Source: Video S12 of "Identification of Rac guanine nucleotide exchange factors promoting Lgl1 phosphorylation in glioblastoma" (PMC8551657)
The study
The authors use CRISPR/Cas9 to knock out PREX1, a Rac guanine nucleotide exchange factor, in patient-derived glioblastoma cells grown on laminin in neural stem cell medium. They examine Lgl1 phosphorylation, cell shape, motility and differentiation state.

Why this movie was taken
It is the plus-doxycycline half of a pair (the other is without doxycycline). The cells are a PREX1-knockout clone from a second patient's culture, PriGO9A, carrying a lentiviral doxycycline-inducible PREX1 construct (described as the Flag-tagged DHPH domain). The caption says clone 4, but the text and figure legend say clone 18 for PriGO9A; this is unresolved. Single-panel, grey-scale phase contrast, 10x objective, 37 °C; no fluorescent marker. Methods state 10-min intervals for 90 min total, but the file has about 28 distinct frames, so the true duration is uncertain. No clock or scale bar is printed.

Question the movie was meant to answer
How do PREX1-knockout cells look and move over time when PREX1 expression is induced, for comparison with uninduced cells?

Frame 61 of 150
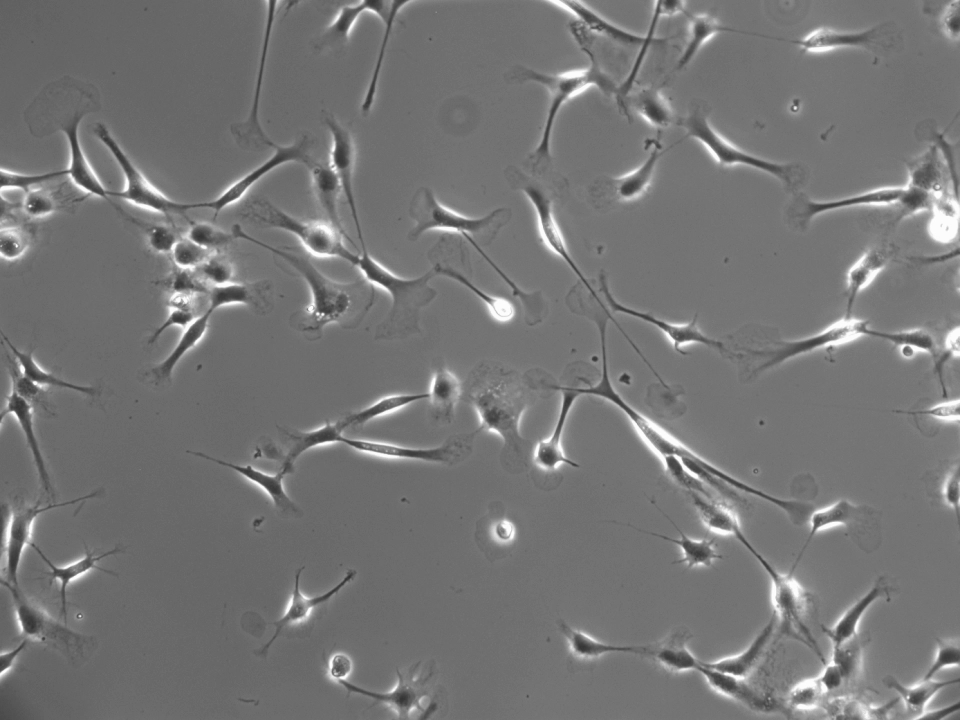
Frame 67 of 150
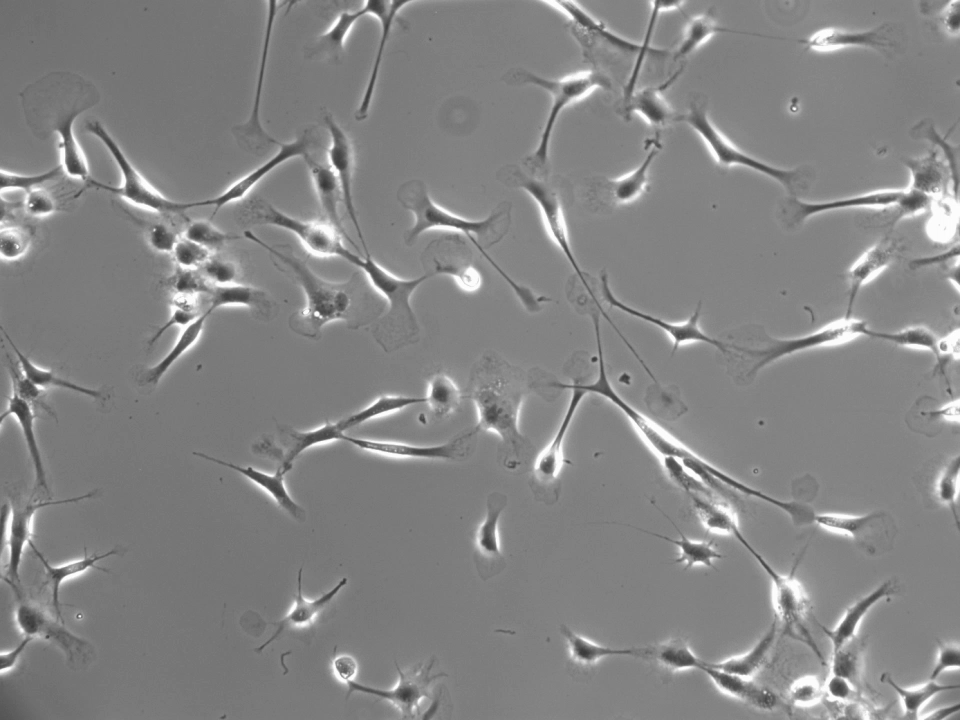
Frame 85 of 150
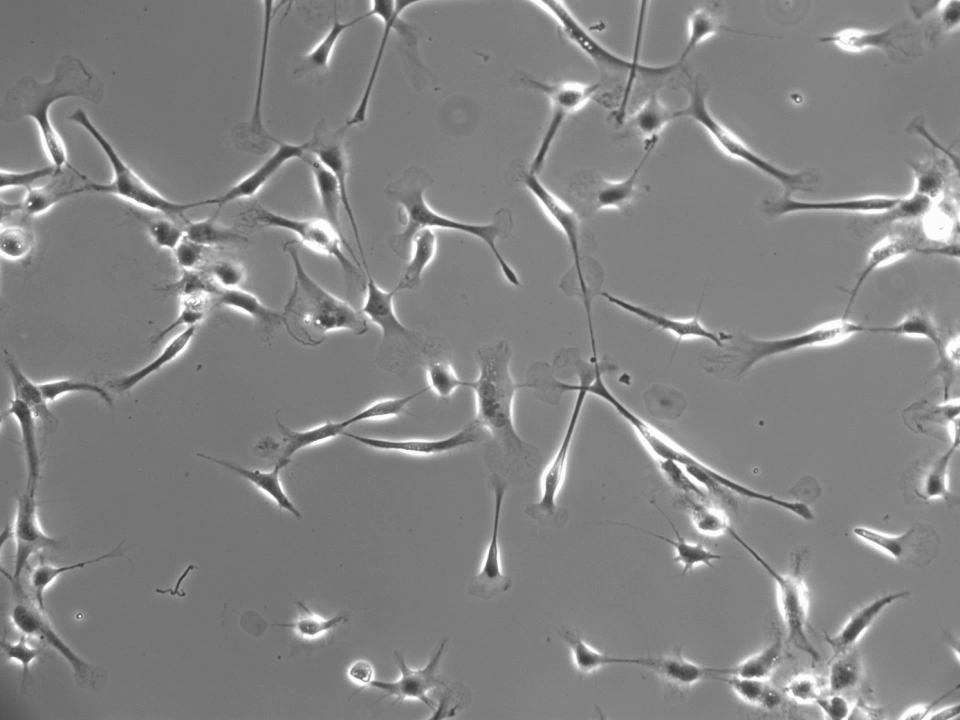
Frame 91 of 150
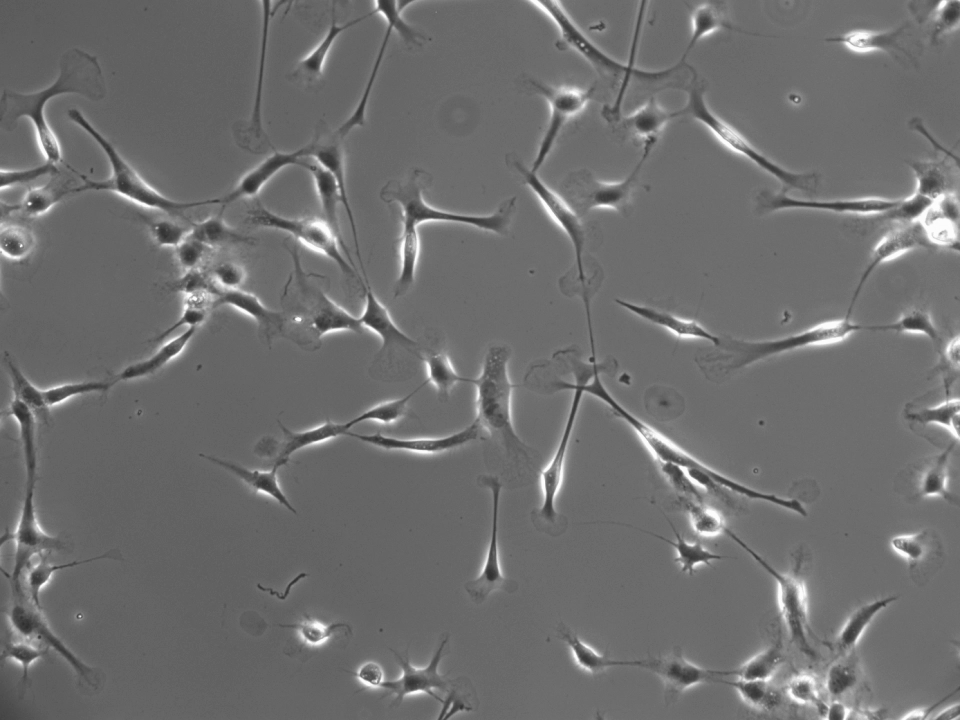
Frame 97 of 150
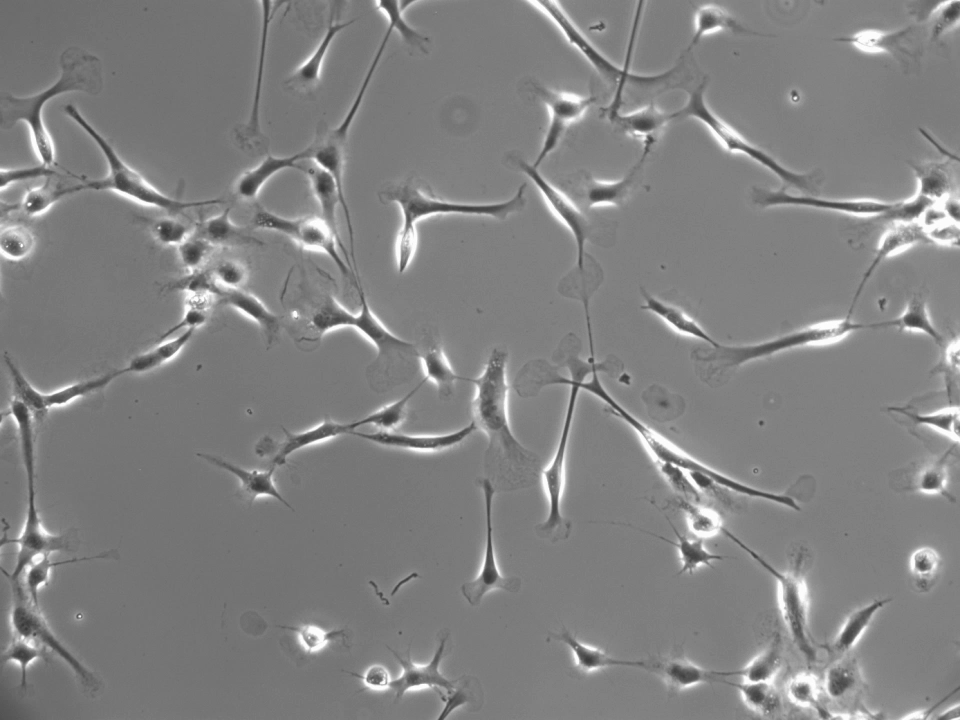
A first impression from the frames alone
A lamellar sheet outlives its visible link to a cell and keeps remodelling without crawling. Seen: the sheet hangs on a beaded thread from a distant cell until about frame 54. The thread is lost around frame 61. The sheet then persists to the end, turning from crescent to rounded to lobed, and stays almost exactly in place. Known: fragments without a nucleus, such as keratocyte fragments, can keep actin dynamics and often crawl. Inference: this is probably a cut-off cytoplasmic fragment with working actin but no stable polarity. If so, deregulated Rac activation by the DHPH module could keep its edge active all round, which is speculative.

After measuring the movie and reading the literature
A cast-off cell-edge sheet keeps reshaping
In one film of glioblastoma cells, a thin sheet that had lost its visible threads kept making small edge movements for eight images without crawling, until another cell touched it, but whether it is truly cut off and lacks a nucleus was not tested.

What could not be tested comes first. These phase-contrast files cannot show whether the sheet has a nucleus, is sealed from every cell, contains working actin, or depends on PREX1. What follows is one sheet, in one movie, over eight free images.

Glioblastoma cells on laminin put out thin processes ending in flat fans. The file contains 25 separate images, each repeated six times. The sheet is there from the first. A faint beaded thread runs from it to a bright cell on the right; it weakens after frame 55, with a trace at frame 61 and a stub near the far cell at 67-73. A second thread, from a spindle cell at upper left, ends on the sheet at frames 61-67 and is gone at 73. The first reader's frame 61 is therefore too early.

From frame 73 to 115 nothing visible touches the sheet. Its area varies by 2% and its centre ends 0.8 pixel from its start. Its edge changes by 1.04 pixels per image against 0.51-0.57 for a fixed optical ring. Remodelling without crawling is seen, but it is small and uneven: four of eight sectors moved both ways, one only outward, three not at all. The ring itself had one two-way sector. An edge active all round is not supported.

From frame 121 a neighbouring process touches the sheet; its interior then coarsens and its dark centre fades. This is a single event, and fusion is not shown. The late lobed shape cannot be credited to the sheet alone.

Two other sheets give mixed evidence. One, beside a process fan and later clear of it, has a moving edge, but it also drifts, which inflates the measure. The other, strand-linked through most of the film, is as still as the ring over frames 73-145. No clear example was seen in five other movies, but the search was too poor to establish absence.

I favour a retracting process that left its flat end behind as a living fragment. A hidden thread or a tiny whole cell remains possible. The Rac explanation is speculation.

The passages read do not mention detached sheets; Figure 8A shows this one unmarked. The nearest paper opened describes nucleus-free remnants after Rac-pathway loss (PMC10723291); stationary lamellar fragments are already modelled (PMC5206284, abstract). What remains new is one more instance, in a glioblastoma culture. A nuclear label, LifeAct and photobleaching would decide it.

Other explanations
1. Hidden tether still supplying the sheet (0.17). For: 10x phase contrast cannot resolve nanotubes; the line measure is blind at f1 although beads show a thread. Against: nothing visible in the images from f79.
2. A very small flat whole cell with a nucleus (0.13). For: persistent dark central body. Against: no thick bright soma; the body weakens after contact.
3. Measurement noise or inert residue (0.05). For: small movements; a single static control. Against: shape changes are visible by eye (f73, f97) and disc 3 over f73-145 also gives the low value.
4. Parent is the adjacent branched cell, not the right-hand cell: possible at f1-19, when the sheet abuts that flank; a gap is visible from f25. Changes the parent only.
5. Fusion with the neighbour from f121: only contact or overlap is seen; untested.

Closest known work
PMC10723291 (opened by keyword), nearest opened: loss of Rac or its GEF complex makes a migrating C. elegans leader cell fragment and leave a persistent patch without a nucleus. Same: a remnant of a migrating cell, Rac pathway. Differs: Rac loss rather than an induced Rac GEF, in vivo, nucleus labelled. Left as new: only a thread-free sheet with a moving edge in a glioblastoma culture.
PMC5206284 (abstract only): model of lamellipodial fragments with symmetric non-moving and polarized moving states, said to match experiments. Same: a stationary state. Differs: model; no glioblastoma.
PMC7842913 (abstract only): failed rear retraction then fragmentation. Differs: bacterial effector.
PMC4552846 (abstract only): cut nucleus-free fragments bleb. Differs: Dictyostelium, cut by hand.
PMC12341899 (abstract only): enucleated cells still migrate. Differs: whole enucleated cells.
Keratocyte fragment work is recalled, not opened.

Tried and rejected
Registration on the dark particle: it shifts while fixed dots do not. First edge segmentation locked onto the branched cell's halo; f55-67 of the second were unreliable. First detector run returned nothing. Detector tracks mostly caught gaps between cells and an optical ring, so counts per movie are not used. The thread z-score did not discriminate (to -6.9 with no thread) and raw depth is imperfect (0.997 at f1 with a thread; 0.995 at f139 with none seen), so images carry the thread claim. Micrometre sizes are withheld: the figure's scale bar could not be reconciled with the optics.

